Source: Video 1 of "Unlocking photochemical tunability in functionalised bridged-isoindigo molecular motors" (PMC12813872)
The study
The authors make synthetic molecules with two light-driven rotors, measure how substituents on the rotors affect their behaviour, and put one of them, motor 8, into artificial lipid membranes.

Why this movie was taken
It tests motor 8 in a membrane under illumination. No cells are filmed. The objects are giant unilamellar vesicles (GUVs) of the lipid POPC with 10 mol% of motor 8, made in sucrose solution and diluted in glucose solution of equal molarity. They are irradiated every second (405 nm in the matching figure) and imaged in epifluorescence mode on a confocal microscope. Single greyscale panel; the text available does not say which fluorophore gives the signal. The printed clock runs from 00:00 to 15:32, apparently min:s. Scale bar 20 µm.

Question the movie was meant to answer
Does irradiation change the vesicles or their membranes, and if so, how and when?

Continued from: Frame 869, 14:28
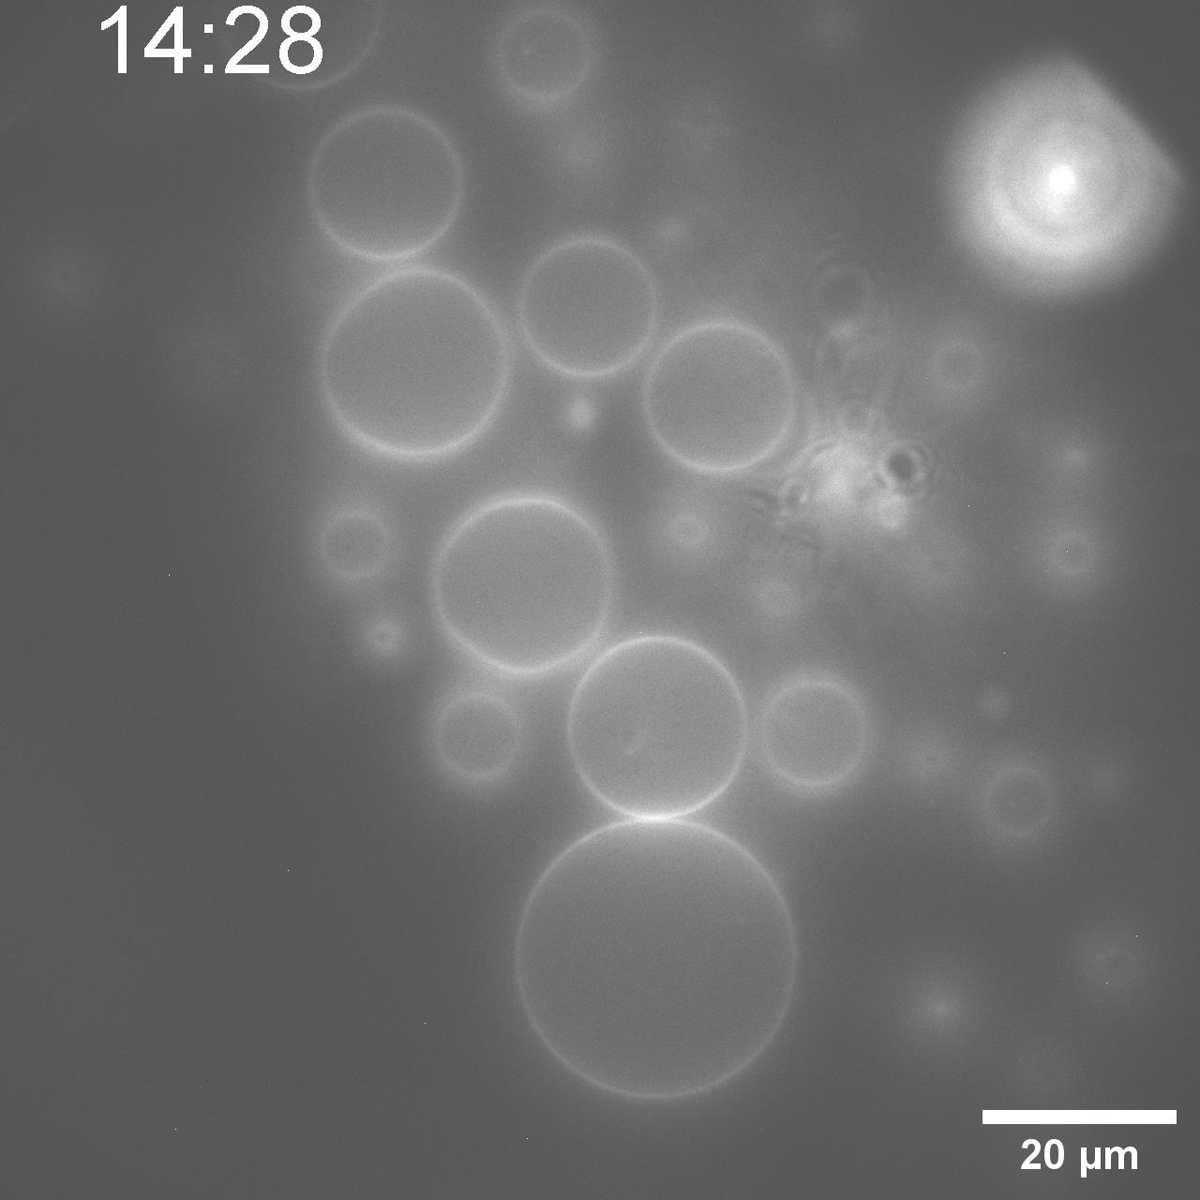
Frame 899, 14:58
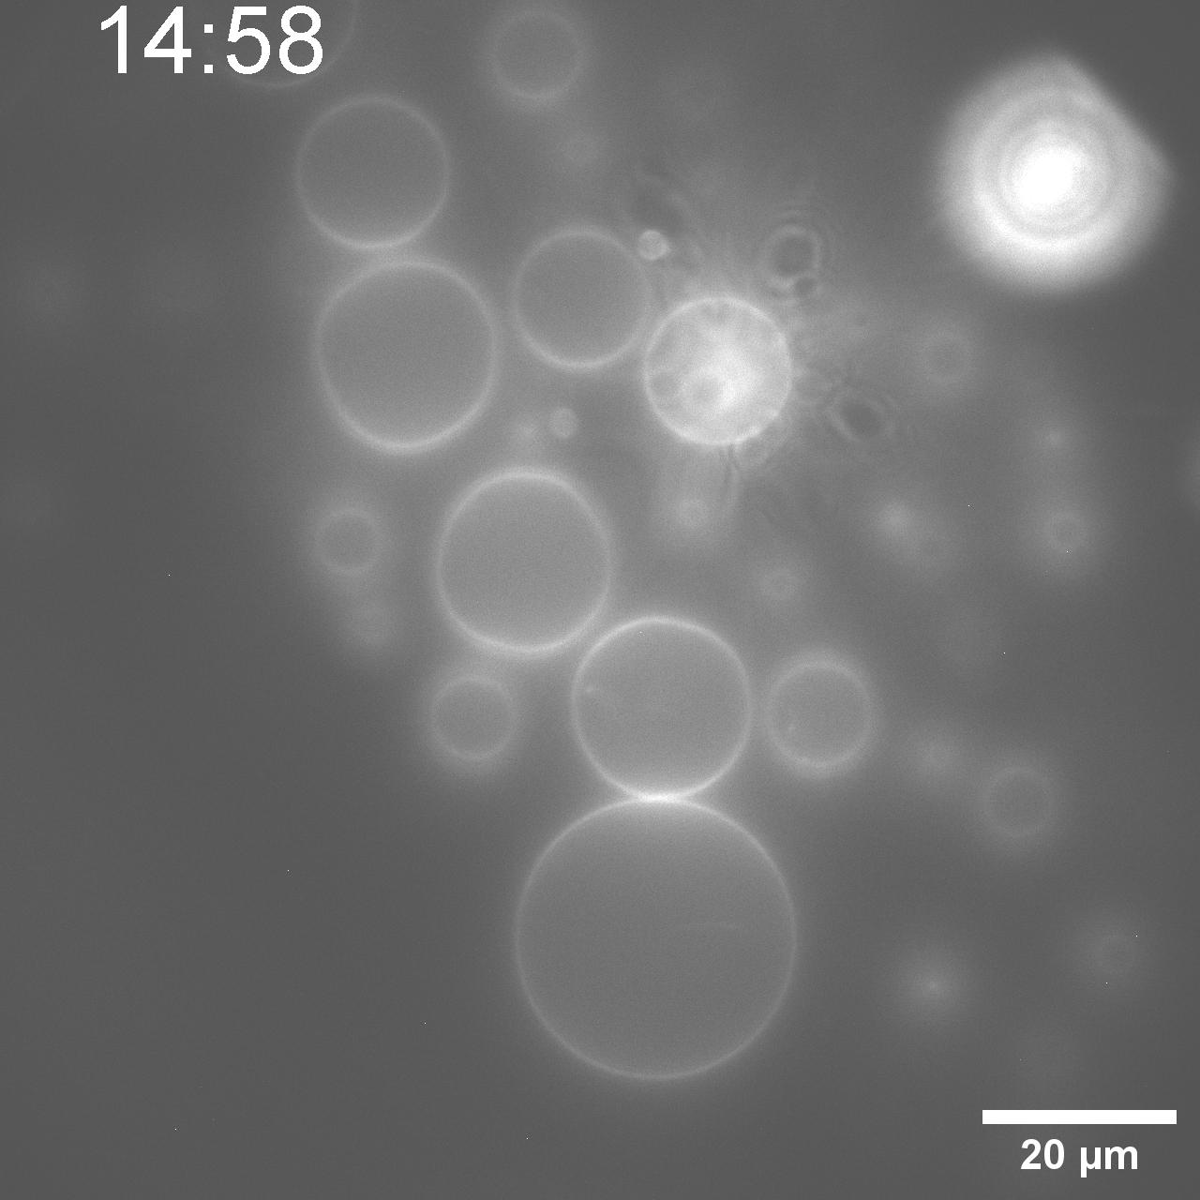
The loose lipid cluster has reached the medium vesicle and is probably sliding over or under it rather than merging with it. A bright patch appears by 14:44 just inside the rim facing the cluster, then widens and shifts inward, and by 14:58 the whole disc glows unevenly. Rounded dark patches and streaks are seen across the disc, as expected of an overlapping object viewed through a sucrose-filled vesicle that bends its light. The brightness rises across the disc at least as much as at the rim, and glow also spreads outside the vesicle, so the added light is not specific to the bilayer. Lipid transfer through hemifusion cannot be excluded yet: lipids entering a fluid bilayer would spread around a 15 µm vesicle within about ten seconds. The outline shows no bulk fusion or rupture, and nothing ties the event to rotor motion.

Two rounded bodies remain outside. The upper large and upper bright vesicles again elongate slightly, fitting their slack membranes, while the lower pair stays unfused and the lower bright vesicle's tubule keeps changing form.

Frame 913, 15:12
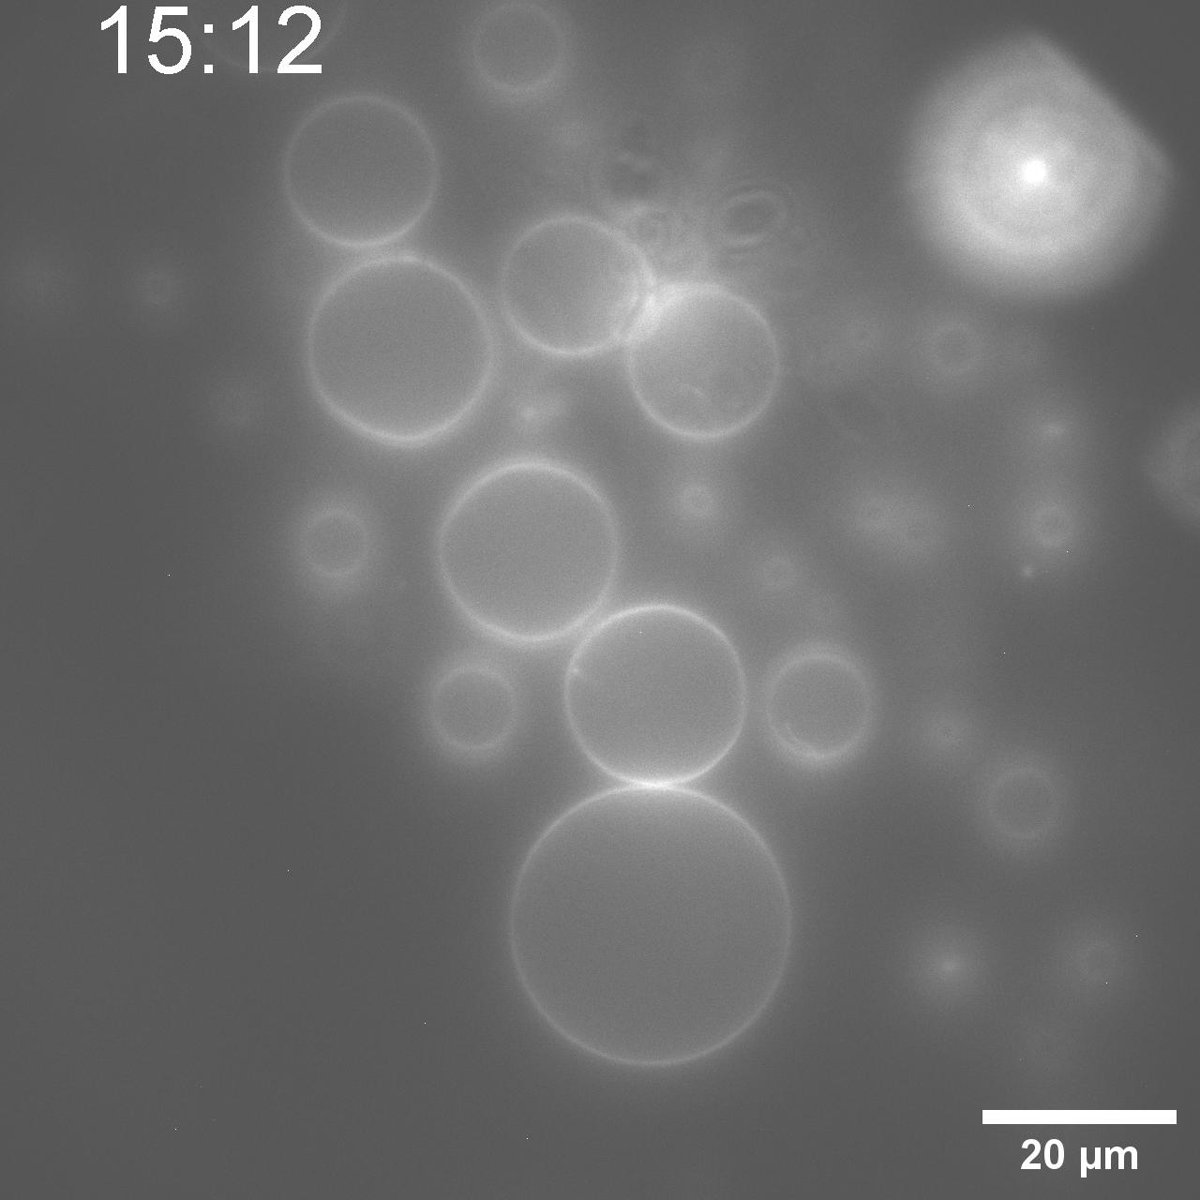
The medium vesicle loses nearly all the brightness it seemed to gain from the lipid cluster, so the cluster was almost certainly passing over or under it rather than merging with its bilayer. Its patchy glow evens out and weakens by 15:08; by 15:10 a bright patch sits where this vesicle meets its neighbour, then dims within two seconds. Lipid that had mixed into the bilayer would have spread and left the whole rim brighter. By 15:12 the rim stands no further above its surroundings than at 14:28, before the overlap. The vesicle stays closed at about 15 µm, and as the glow clears a short strand and dot reappear inside, probably its tubule.

The upper large and upper bright vesicles become rounder again, as slack membranes do. The lower pair remains unfused. The very bright body dims and blurs around a shrinking core, while its straight side stays almost fixed as the body shifts, supporting clipped defocused light over a real facet.

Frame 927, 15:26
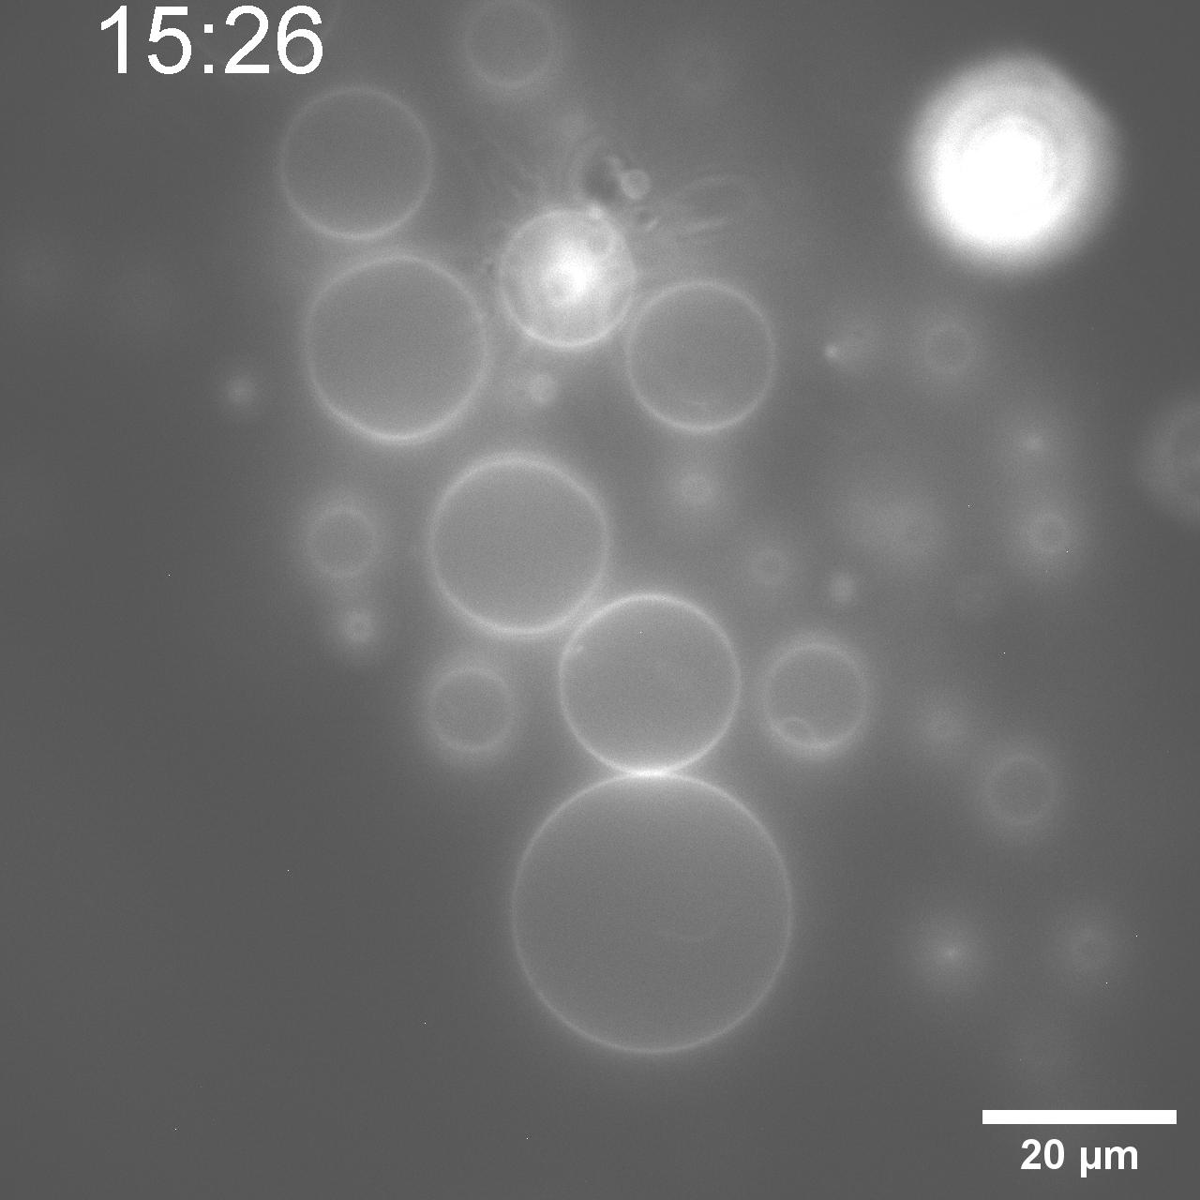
The loose lipid cluster is now passing over or under the medium vesicle's neighbour, repeating the earlier sequence there. Fluorescence brightens at the facing rim by 15:14, a ringed patch moves inward by 15:16, and by 15:26 the centre is intensely bright. Lipid mixing into this fluid bilayer should brighten the rim broadly, so overlap is likelier, perhaps with the sucrose-filled vesicle acting as a weak lens; limited transfer or hemifusion cannot be excluded here. The neighbour stays closed at about 14 µm. The medium vesicle's rim is no brighter than before its own overlap, which argues against lasting lipid uptake.

A small rounded body sharpens outside the neighbour, probably by coming into focus. The very bright body narrows from about 27 to 20 µm while its core broadens and saturates, a reversal favouring vertical drift over swelling.

A looped strand lies along the rim of the small vesicle right of the lower bright one, and a faint streak returns in the largest, so both still store area in tubules. The upper bright and upper large vesicles remain slack, and the lower pair is still unfused.

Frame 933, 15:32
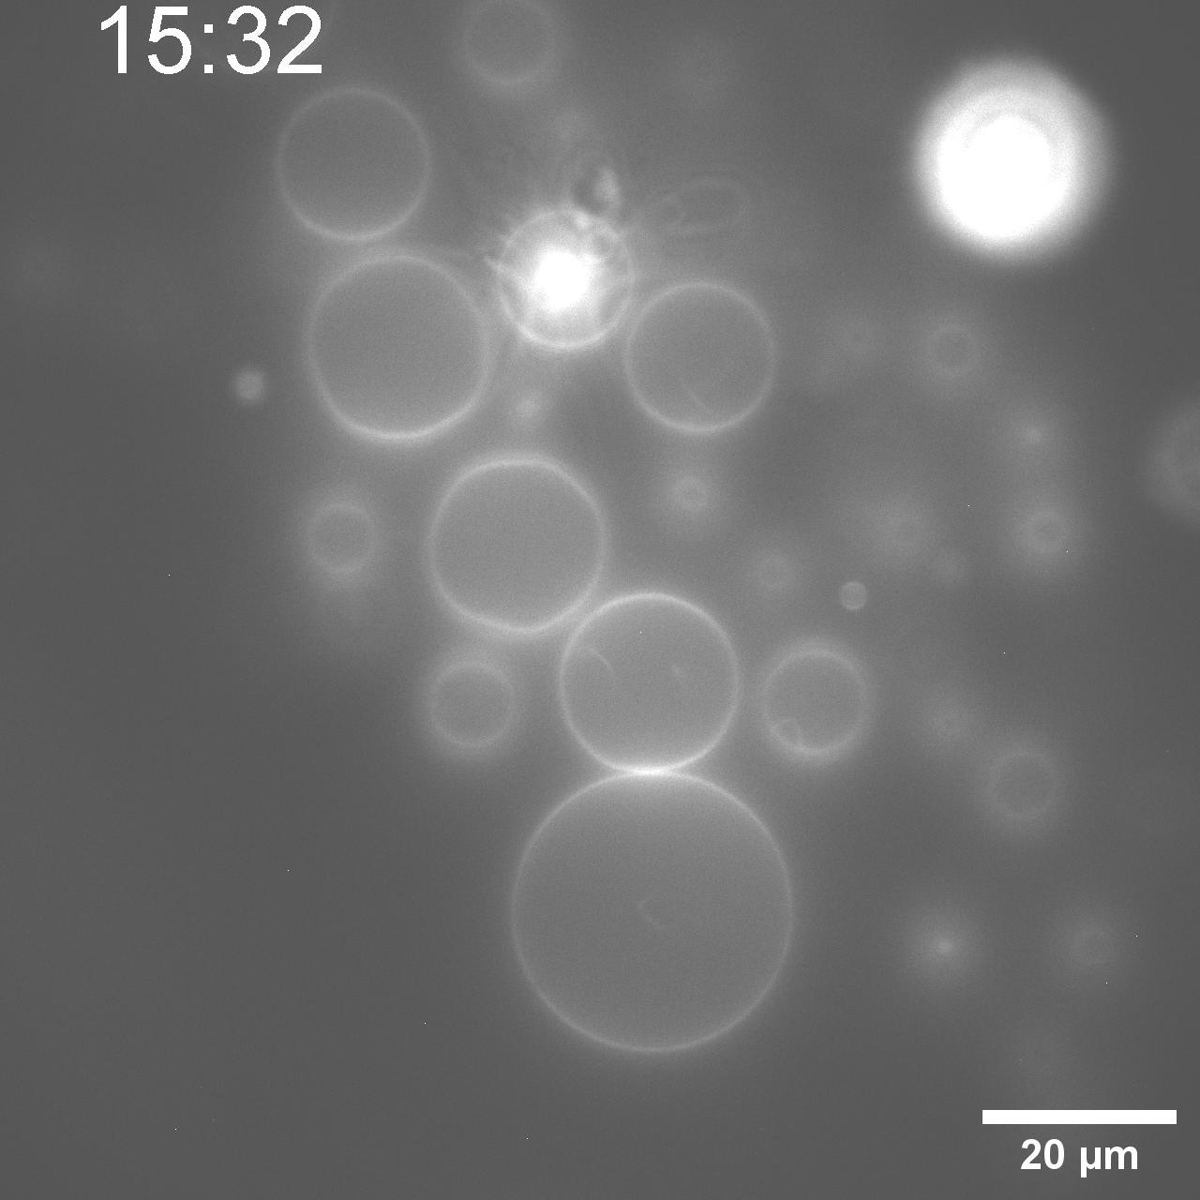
The medium vesicle's neighbour stays closed at about 14 µm while the glow at its centre intensifies and saturates by 15:32. The added light remains central instead of spreading evenly around the fluid bilayer, and fine streaks extend past its rim, so the lipid cluster is probably still passing over or under it. The movie ends before the glow clears, so some lipid transfer to this vesicle cannot be excluded.

Tubules keep bending through focus: the medium vesicle's strand goes from a faint trace to a curl and then a straight rod, the largest vesicle's streak becomes a small hook, and the lower bright vesicle shows an arc beside its rim plus a separate short piece.

The membranes end with more spare area than they first showed. The upper bright vesicle now undulates by about 1.6% of its radius, against 1% in the first minute. The lower bright one is again as slack as before it tightened, despite its tubules. The largest vesicle has widened slowly to about 28.65 µm. No followed vesicle has clearly ruptured or fused. These trends fit area gain during irradiation, but without dark and motor-free controls the part played by motor 8, rather than lipid oxidation, remains unresolved.

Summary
These POPC vesicles are closed, fluid bilayers holding motor 8. Because bilayers barely stretch, their shape reports spare area and tension. At 00:00 one vesicle already holds a thread, probably a lipid tubule, and several undulate slightly. Four vesicles then change in a related way. The small vesicle right of the lower bright one tightens near 01:04, the lower bright one by 01:48, and the medium one at about 05:56: undulation falls three- to sevenfold or more and the outline rounds up as a strand appears or loops inward. The largest vesicle first widens from 28.4 to 28.7 µm, then narrows again by 02:10 as its first strand appears. The upper bright and upper large vesicles never show a tubule and stay slack. Later, the lower bright vesicle loosens again and the largest slowly widens to about 28.65 µm. Vesicles gather, and the lower pair touches from about 06:40 without fusing. A very bright body enters near 12:02 and mostly drifts through focus. From 14:44 a lipid cluster crosses the medium vesicle, leaving its rim no brighter, then its neighbour.

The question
The movie answers this partly. Membranes do change during irradiation: spare area grows in several vesicles, seen as stronger undulation (medium vesicle 0.35 to 0.8% of its radius by 05:20; upper bright 1 to 1.6% by 15:32), and is repeatedly packed into inward tubules, after which the membrane is taut. None clearly ruptures or fuses. One vesicle shown throughout stays taut, so the response is uneven. The companion movie of a single vesicle repeats the pattern: undulation grows from about 5 min, then collapses within seconds near 14:22, after which two strands can be seen. The supplement's title for both movies, lipid area expansion upon irradiation, fits. Neither has a dark, motor-free or pre-irradiation period, so rotor motion cannot be separated from lipid oxidation. Photoswitchable lipids do expand membranes, plain POPC showed no area change in that study, and long UV exposure caused tubulation ascribed to photooxidation (PMC10625111).

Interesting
The tubules point inward and several join the rim (01:36, 05:34, 09:26). This suggests negative spontaneous curvature, perhaps from unequal sugars or uneven motor insertion. In vesicles doped with a photoswitchable lipid, light-generated area also became lumenal nanotubes, with salt and sugar asymmetry stabilising them (PMC11187966). Confidence is high that tightening and tubules coincide, moderate that one causes the other, and low that the motor drives it. Matching sugars on both sides, with motor-free vesicles, would test this.

Slack vesicles look narrower, yet the medium one regained its width within seconds of tightening. Its narrowing is therefore shape, not lost volume; the upper bright vesicle's 3% narrowing is probably similar, although deflation or focus could contribute. Confocal stacks giving area and volume would settle it.

The two brightest vesicles look dimmer at 15:32. Bleaching or photoconversion is possible, but rim brightness also jumped when the stage moved (12:02 to 12:08), so uneven illumination contributes. Confidence in bleaching is low; flat-field correction and dark recovery would help.

